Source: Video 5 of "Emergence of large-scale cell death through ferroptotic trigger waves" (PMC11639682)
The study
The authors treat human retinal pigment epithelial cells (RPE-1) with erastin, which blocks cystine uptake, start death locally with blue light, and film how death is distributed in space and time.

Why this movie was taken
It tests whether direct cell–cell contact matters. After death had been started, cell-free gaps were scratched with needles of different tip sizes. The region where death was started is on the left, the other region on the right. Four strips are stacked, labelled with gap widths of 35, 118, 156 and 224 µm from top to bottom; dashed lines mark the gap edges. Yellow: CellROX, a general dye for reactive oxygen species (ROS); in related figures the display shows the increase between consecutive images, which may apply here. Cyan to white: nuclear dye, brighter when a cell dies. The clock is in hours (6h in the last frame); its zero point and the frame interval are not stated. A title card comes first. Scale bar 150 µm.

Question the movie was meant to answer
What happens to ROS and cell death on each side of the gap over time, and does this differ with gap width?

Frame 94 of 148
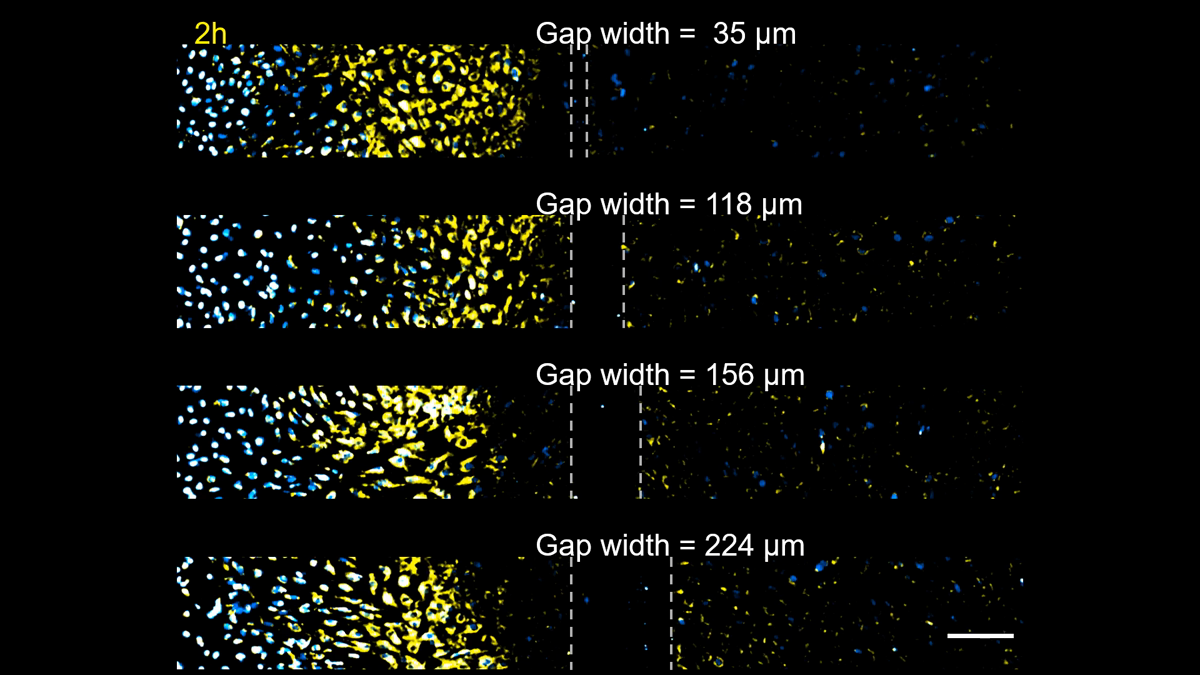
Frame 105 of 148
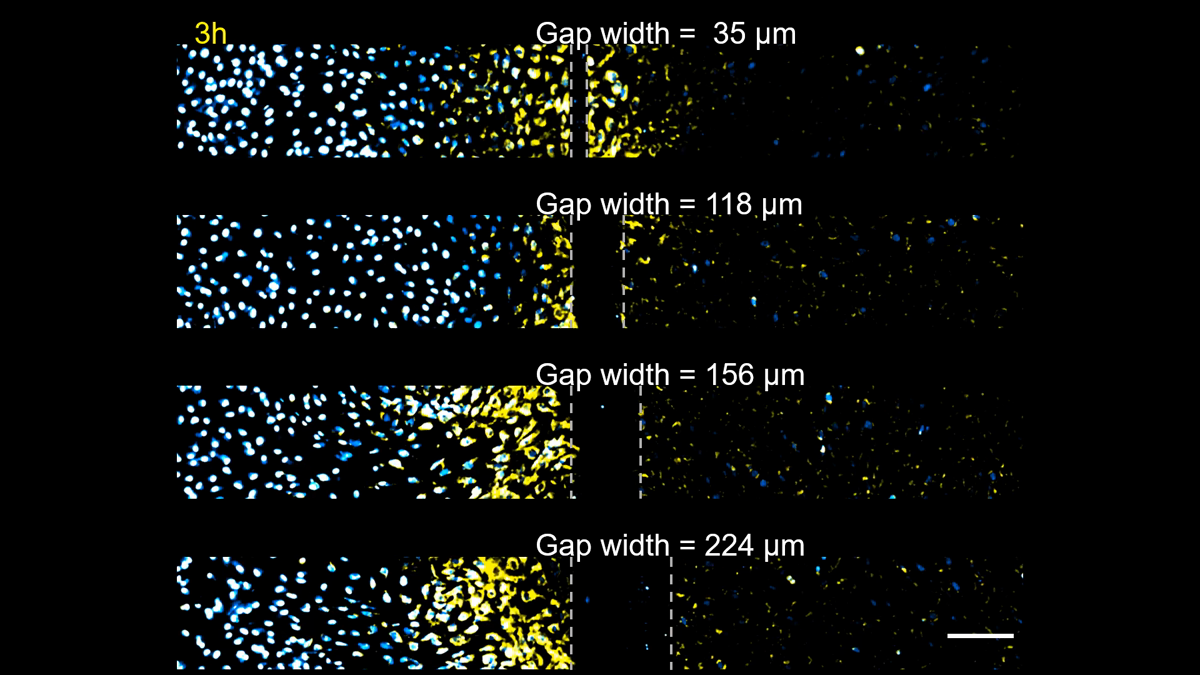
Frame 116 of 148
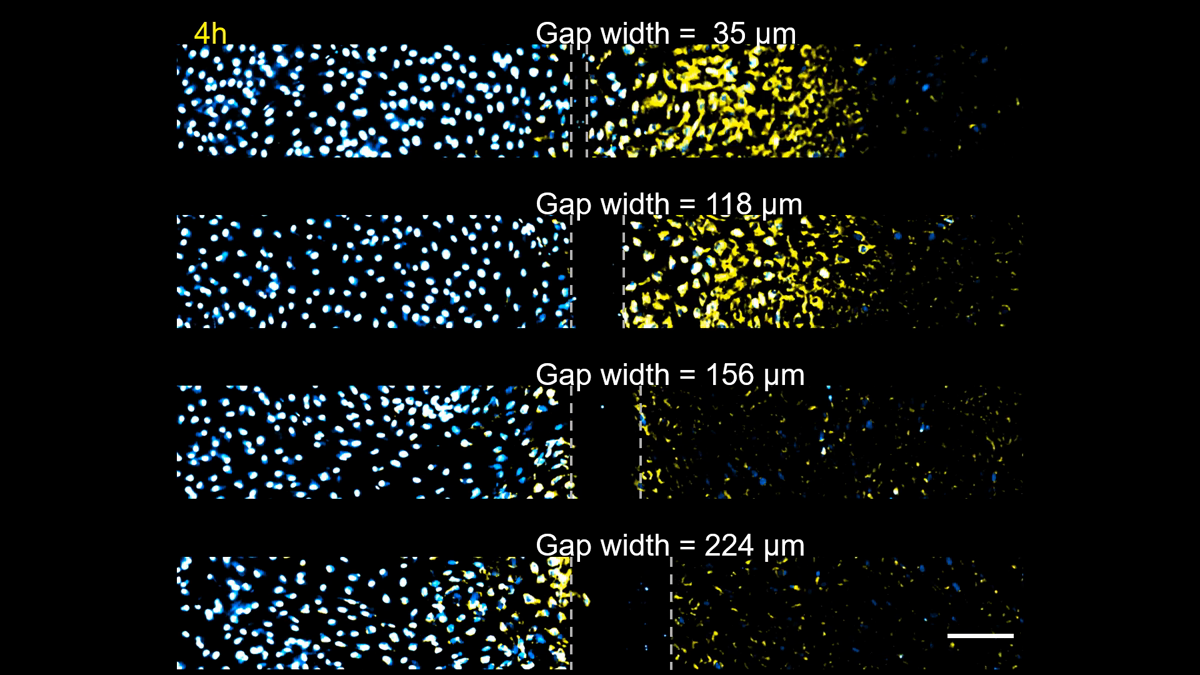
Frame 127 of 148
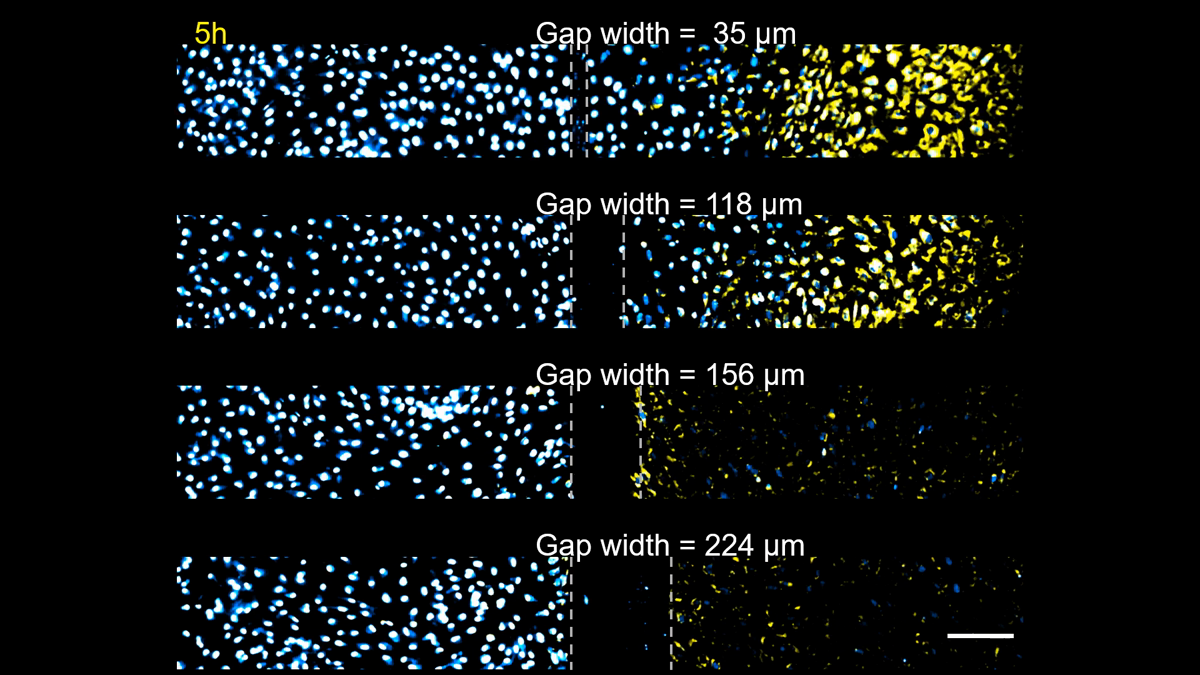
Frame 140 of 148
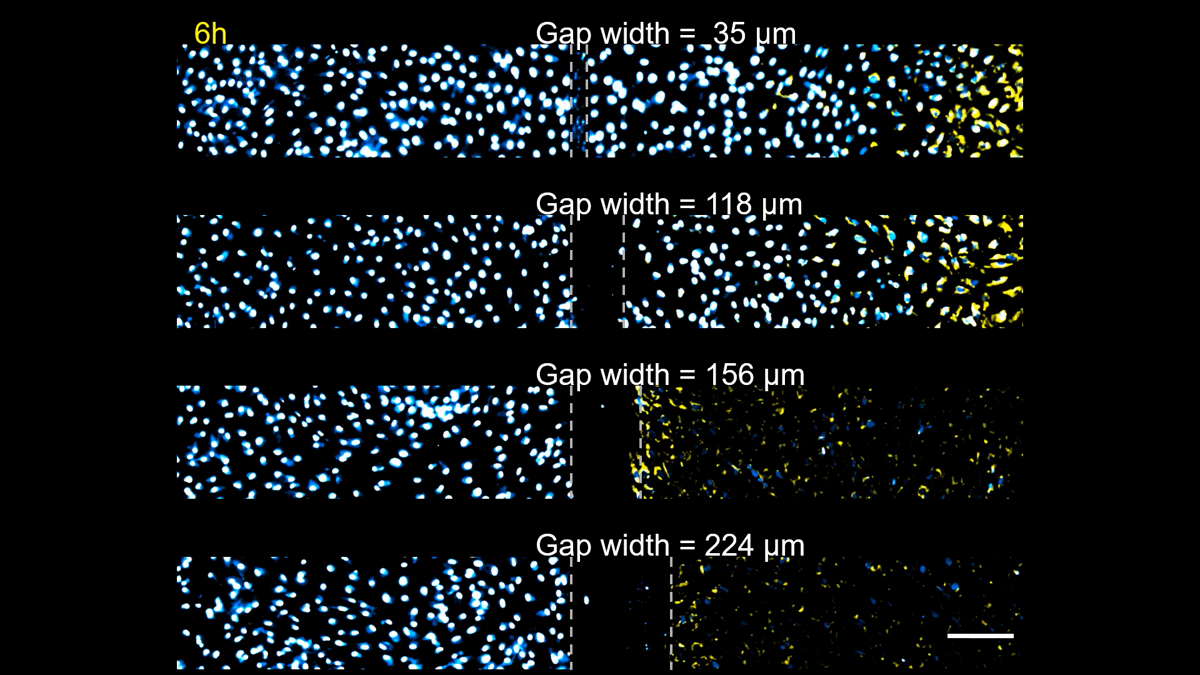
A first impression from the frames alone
Edge cells hold an intermediate ROS state for 2–3 h without dying or passing it on. In these frames CellROX rises in the far edge cells after the opposite front arrives (3h). It is clearer at 4h and still present, slightly denser, at 5h and 6h, but few nuclei brighten and no front forms. Elsewhere cells that turn densely CellROX-bright have bright nuclei and lose CellROX within about 1–2 h. A simple bistable switch with a falling input predicts either ignition or relaxation. A lasting intermediate level suggests a third state (inference): subthreshold cells with partial antioxidant compensation, a slowly decaying lipid-derived signal, or edge cells losing signal to the open gap. If the display shows increases between images, the persistence would mean continued production, which would be more striking.

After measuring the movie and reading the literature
ROS climbs steadily beyond a blocked death wave
In one filmed 156 µm gap that stopped a wave of cell death, cells on the far edge kept gaining reactive oxygen species for the last three hours of filming with almost no deaths; this looks like a continuing climb, not a stable in-between state, and the paper already describes and plots it.

What cannot be tested comes first. The film has seven images, one per hour, one strip per gap width, and processed display. It cannot show single-cell levels, cause, or fate after 6 h.

Ferroptosis sweeps from the left, crosses the 35 and 118 µm gaps and stops at 156 and 224 µm. The first reader saw far-edge cells at 156 µm holding an intermediate ROS level, alive and not passing it on, and suggested a third state.

The edge cells do gain CellROX signal. Yellow area within 45 µm of the cut goes from 4.2 % at 3 h, when the front reaches the opposite edge, to 11.1, 13.4 and 18.1 %. Only 0 to 1 normal-sized nuclei brighten in the first 100 µm, plus one overhanging the gap; the same count finds 10 to 14 in the 118 µm strip. No front forms.

But the level is not held. Edge minus interior rises 5.5 points (2.0 to 8.8) from 4 to 6 h, although the last hour alone is unresolved. This climb is seen in 1 of 2 halted strips: at 224 µm the edge is flat after 4 h and barely above its starting level. Persistence in the same cells is not shown.

Some results cut against a simple account. Edges are yellow at 0 h, before a wave arrives, so scratching contributes. And the 156 µm edge reached 13.1 % without igniting, whereas 118 µm ignited from 7.3 %. Display scaling or ignition already under way could explain that, but one threshold on displayed area does not.

The best explanation remains the authors' own: a diffusible oxidising product of the dying sheet raises ROS in primed edge cells without igniting them by 6 h. The rise is strongest at the cut and fades inward. A scratch without a wave shows none. Delayed ignition is possible.

The paper states this in its text for both gaps, magnifies the edge traces in Fig. 2a, and supplies the control the reader called decisive, Extended Data Fig. 5a. Its model and single-cell figures show low and high ROS states, with few cells between. Its Methods describe difference images for Fig. 2a, which may apply here. Later work on contact-dependent spread regards these cells as primed near threshold.

What is left is small and rests on one strip: the rise outlasts the near-side ROS display by about two hours. Raw traces and longer filming would be needed. The finding is real in outline, misread as a plateau, and already in print.

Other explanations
1. A third stable ROS state (the reader's reading): about 4 %. For: survival at levels that preceded ignition at 118 µm, and a late flat 224 µm trace. Against: 156 µm gains 5.5 points (2.0-8.8) between 4 and 6 h, with no plateau. The paper's single-cell ROS after photoinduction falls into low and high groups, with a few scattered cells between at 0.63-1.25 µM erastin (Fig. 4c, Extended Data Fig. 11a). That is a different stimulus, so not decisive.
2. Scratch or wound-edge ROS alone: about 10 %. For: edge excess at 0 h, and edge cells moving. Against: the excess falls, then rises after 3 h; the no-wave scratch is flat. Probably adds to the 0 h signal.
3. Dye drift, ongoing erastin stress or creeping cells alone: about 8 %. Interior rose about twofold, but edge minus interior still rose.
4. Other or display-only causes: about 3 %.

Compatible with any of these:
- Delayed ignition after 6 h: about 35 %. Not testable in this film.
- Difference display: Methods say wavefront images, naming Fig. 2a, are consecutive-image differences. Not stated for this video. If so, lasting yellow means continuing gain.
- Different cells flashing in turn: not excluded.

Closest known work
PMC11639682 (source, opened): same film, same edge cells, same gradual rise, same cause offered, with a no-wave control. Left as new: only that the 156 µm rise outlasts the near-side ROS display by about 2 h, and that edge area there passed the 118 µm pre-ignition value without ignition, each in one strip.

PMC11947162 (opened at passages): optogenetic GPX4 loss; neighbours gain oxidised lipid with a delay, then die, and spread needs contact. It attributes the contact-free spread in the source paper to primed cells near the death threshold. No scratch gap or halted wave in the passages read.

PMC3461022 (search abstract only, not opened): pinned fronts in bistable networks, theory.

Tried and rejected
Plateau at 156 µm: not supported, since the level rises from 4 to 6 h, although the 5-6 h step alone is unresolved. First profile plot included dashes and was not used. Same-cell persistence: inconclusive. Death hidden in cells overhanging the gap: counted, 1 bright nucleus at 6 h. Single ignition threshold in displayed area: does not fit 118 against 156 µm. Video 9 as a failed-wave comparison: no rim rise, weak test. Video 4: no halted edge.

